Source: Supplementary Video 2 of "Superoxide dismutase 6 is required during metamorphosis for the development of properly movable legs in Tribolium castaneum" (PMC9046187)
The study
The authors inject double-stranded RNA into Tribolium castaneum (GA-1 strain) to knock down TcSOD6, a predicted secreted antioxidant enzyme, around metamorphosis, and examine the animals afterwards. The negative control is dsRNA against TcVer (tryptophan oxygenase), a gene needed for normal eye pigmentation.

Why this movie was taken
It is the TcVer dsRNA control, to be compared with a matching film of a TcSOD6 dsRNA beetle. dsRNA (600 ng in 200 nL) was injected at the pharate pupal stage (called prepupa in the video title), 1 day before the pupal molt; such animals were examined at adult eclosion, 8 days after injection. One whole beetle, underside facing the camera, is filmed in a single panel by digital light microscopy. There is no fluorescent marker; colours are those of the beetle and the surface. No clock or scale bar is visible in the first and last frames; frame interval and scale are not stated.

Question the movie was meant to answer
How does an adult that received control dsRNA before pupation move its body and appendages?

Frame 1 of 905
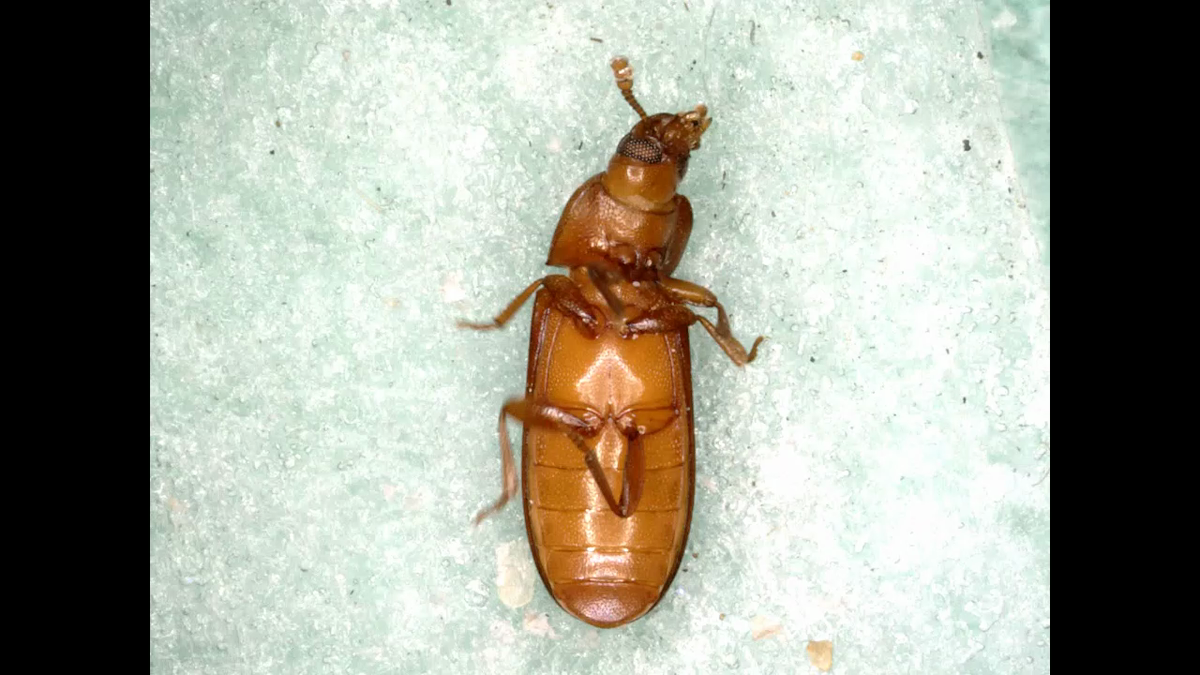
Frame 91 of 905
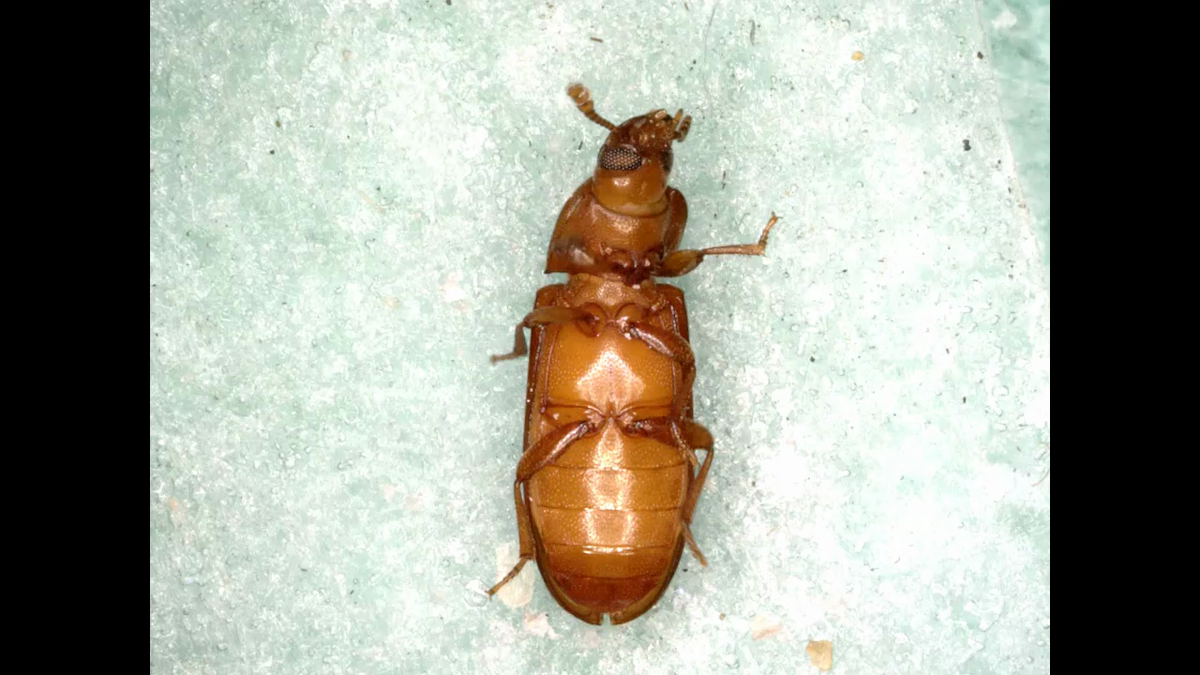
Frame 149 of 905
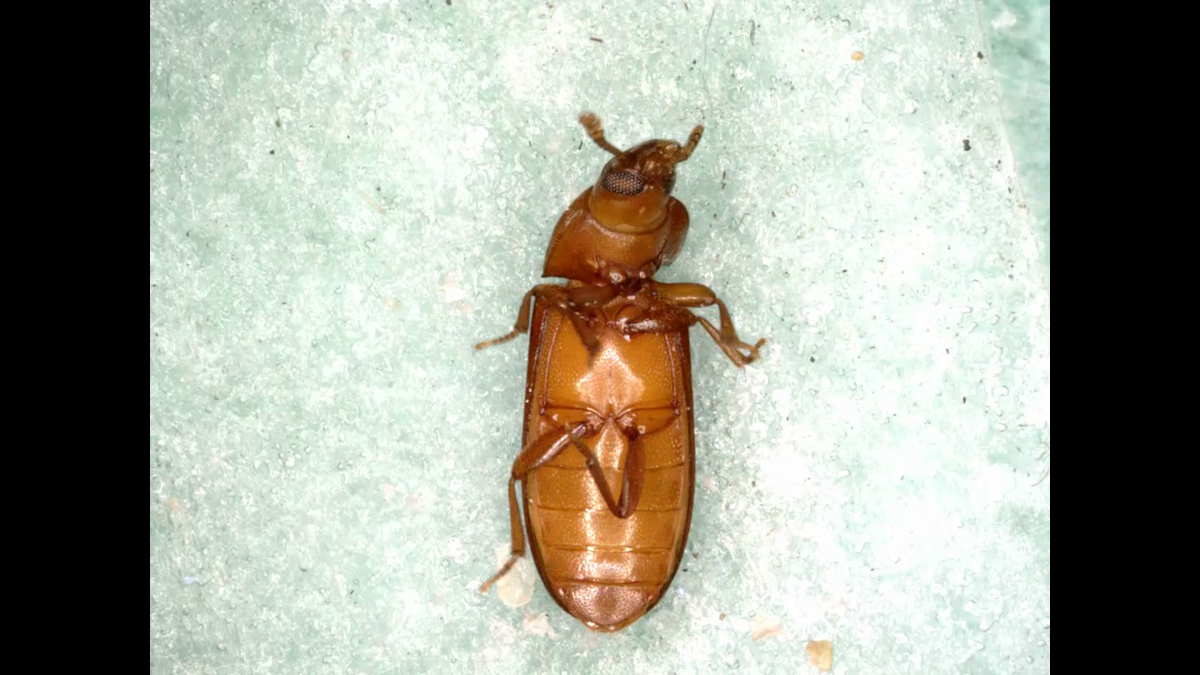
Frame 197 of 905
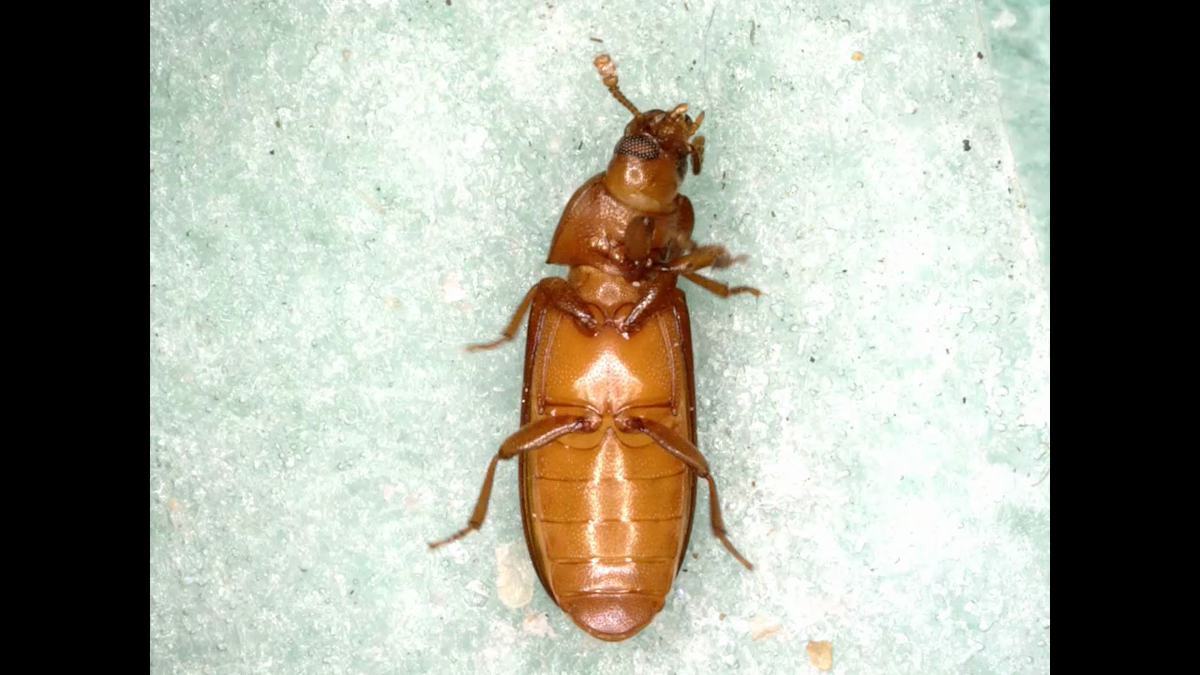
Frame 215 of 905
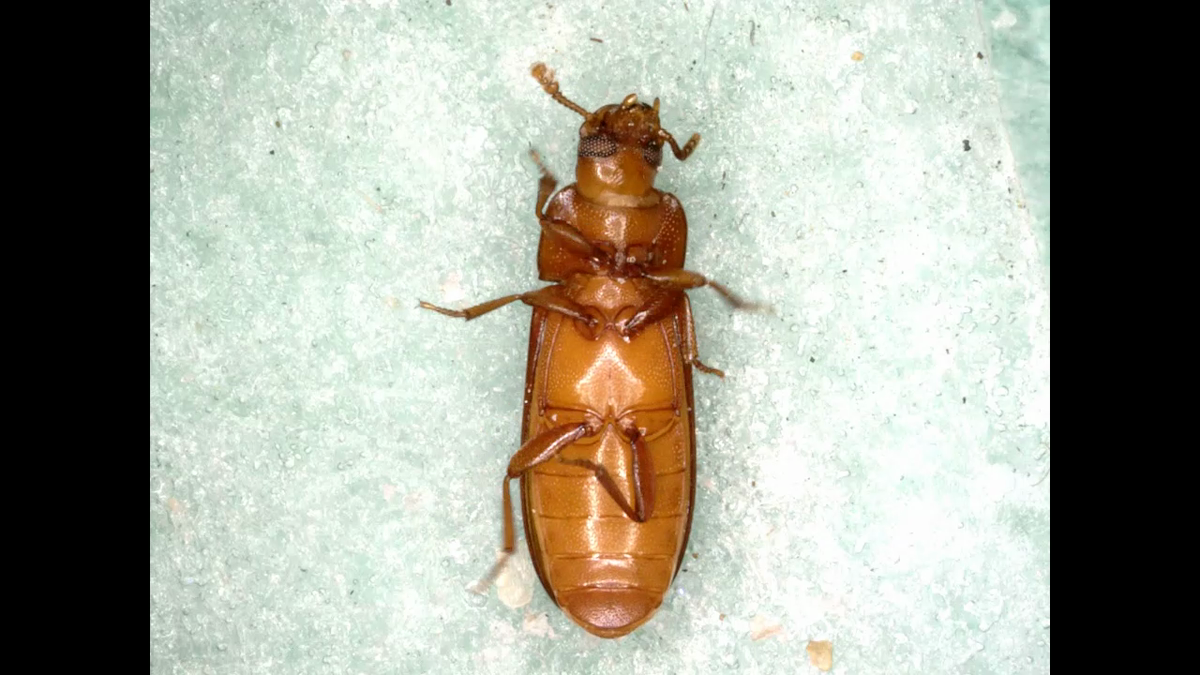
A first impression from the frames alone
The whole body seems to run one lateralised programme, like turning, that flips to its mirror image once. Seen in the sampled frames and notes: until about 541 the front end mostly bends to the animal's left. In that period the right foreleg is often lifted over the prothorax (206, 309, 489), the right middle leg is mostly out, the right hind leg is out more than the left, and the left hind and middle legs step repeatedly. After 599 the arrangement reverses: the bend is to the right, the left foreleg lies over the prothorax (721, 791, 823, 875), the left middle and hind legs stay out, and the right ones cycle. Legs inside the bend step while outer middle and hind legs are held out, in both halves. Inference: this may be a sustained turning command running without ground contact rather than undirected searching or righting. Only one switch, in one animal, supports it.

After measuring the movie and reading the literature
Upside-down beetle switches body bend and leg sides
In one film (1 switch in 1 beetle), a flour beetle on its back bent its front end to one side and later to the other, and its middle legs and antennae swapped roles with the bend while its hind legs did so only in part.

First, what fails or cannot be tested. The movie holds one switch in one beetle. The hind legs are not a full mirror. No film shows the same animal turning upright, so a turning command cannot be tested, and no other film repeats the long bend.

What is seen: the beetle lies on its back and its hind body stays put. Its front end is bent to the animal's left until about frame 541 (median +15 deg) and to its right after 601 (-13 deg), with one sign change near 593. The middle leg inside the bend is the busy one in both halves (181 vs 103 changed pixels, then 205 vs 64). On average the outer antenna is held out and the inner folded, although within the second half the antennae vary against this rule. The switch passes through a symmetrical posture with the abdomen tip out.

The right hind leg keeps working in both halves. The left one pauses: folded on the belly when inside the bend, stretched out when outside it. So 'inner legs step, outer legs are held out' fits the middle legs in both halves, and the hind legs mainly in the second.

'No ground contact' is doubtful. In frames 683-731 the outer hind claws stay at one point while the other side steps. That the foot grips is inferred.

Other films: Video 1, the impaired knockdown, barely moves. In Videos 3 and 4 the bend changes side 15 and 7 times. Middle-leg bias had the expected sign in 11 of 13 bouts, but Video 3 has a standing left bias and only 1 of its 3 right-bend bouts fits. The inner hind leg was busier overall in only 3 of 13 bouts, against the reader's rule. Split zones suggest that hind legs shift inward on the inner side and outward on the outer side, but this is exploratory, and the main film does not show it significantly. Antennae do not follow the bend there.

The best account is asymmetric righting or searching, with a turning command, simple mechanics and chance alignment still open. Stick insects turning on a slippery surface step faster on the inside, and overturned lanternflies search and plant feet before rotating, so the kind of behaviour is familiar.

The source paper reports slow, rigid legs and failed turning over in knockdowns, with no side analysis. A short search of open papers found no description of this state in supine Tribolium. It is a modest case in one animal.

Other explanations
1. Sustained turning command (the reader's idea), about 0.2. For: bend, middle legs and antennae flip close together; inner middle legs busier; inner hind legs complete more detected cycles; stick insects on a slippery surface step faster on the inside (PMC4894755). Against: hind legs do not mirror fully; in the other films the outer hind leg is busier in 10 of 13 bouts; bends there flip 15 and 7 times with weak coupling; antennae do not follow bend there (r=-0.40, opposite sign, and 0.12); parked claws make 'no ground contact' doubtful. The decisive test, comparing the same beetle turning upright, cannot be run with these films. Not exclusive of righting.
2. Mechanical consequence, about 0.15: bending or tilting changes which legs reach the ground. For: bend changes first (583, then 609 and 621), through a symmetrical posture with the abdomen tip out. Against: elytral axis, centre and rim barely differ (axis -0.16 vs -0.52 deg), so no large roll; a small tilt cannot be excluded.
3. Separate habits of each appendage that happened to change together, about 0.1. For: one switch only, side biases in the other beetles, within-half coupling near zero before 540. Against: same-sign middle-leg correlations in two other beetles.
4. Measurement artefact: low for the main film, where two zones and two thresholds agree and frames show it. For Videos 3 and 4 it cannot be dismissed: whole-zone middle motion gave r=0.35 (p=0.06) and -0.09, and one Video 4 zone falls to r=0.05 at the stricter threshold.

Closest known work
Nearest opened: PMC4894755, stick insects in optomotor turning on a slippery surface. Same: side-specific leg programmes, inside legs stepping faster when legs are uncoupled through the ground. Differs: upright, tethered, visually driven.
PMC11428466 (opened): overturned lanternfly nymphs search, plant feet, then rotate, often diagonally; it cites Frantsevich 2004 for 20 righting modes in 116 beetle species (not read). Same: supine searching and planting. Differs: species; the passages read show no mirror switch.
PMC3390555 (opened): cockroach central complex and turning, background only.
Search results only, not opened: PMC9114818, PMC8315797, PMC12045640.
Left as new: only the description of a long trunk bend with one inversion, and the middle-leg side swap, in one supine adult Tribolium.

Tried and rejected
Splice, drift and freeze artefacts: none that matter. The glare-based roll proxy was noisy and was replaced by elytral outlines. Whole-zone motion mixes forelegs with middle legs, so zones were split; this was chosen after seeing a check, so the split-zone result is exploratory. Whole-film p values in the main film treat one switch as many samples and mean little; the others are uncorrected over many zones and thresholds. Automatic cycle counts miss small steps. Video 1 gave zero cycles, but in only 8 kept frames bent beyond 5 deg, so it is a poor negative control. Foreleg crossing was judged by eye, not measured.

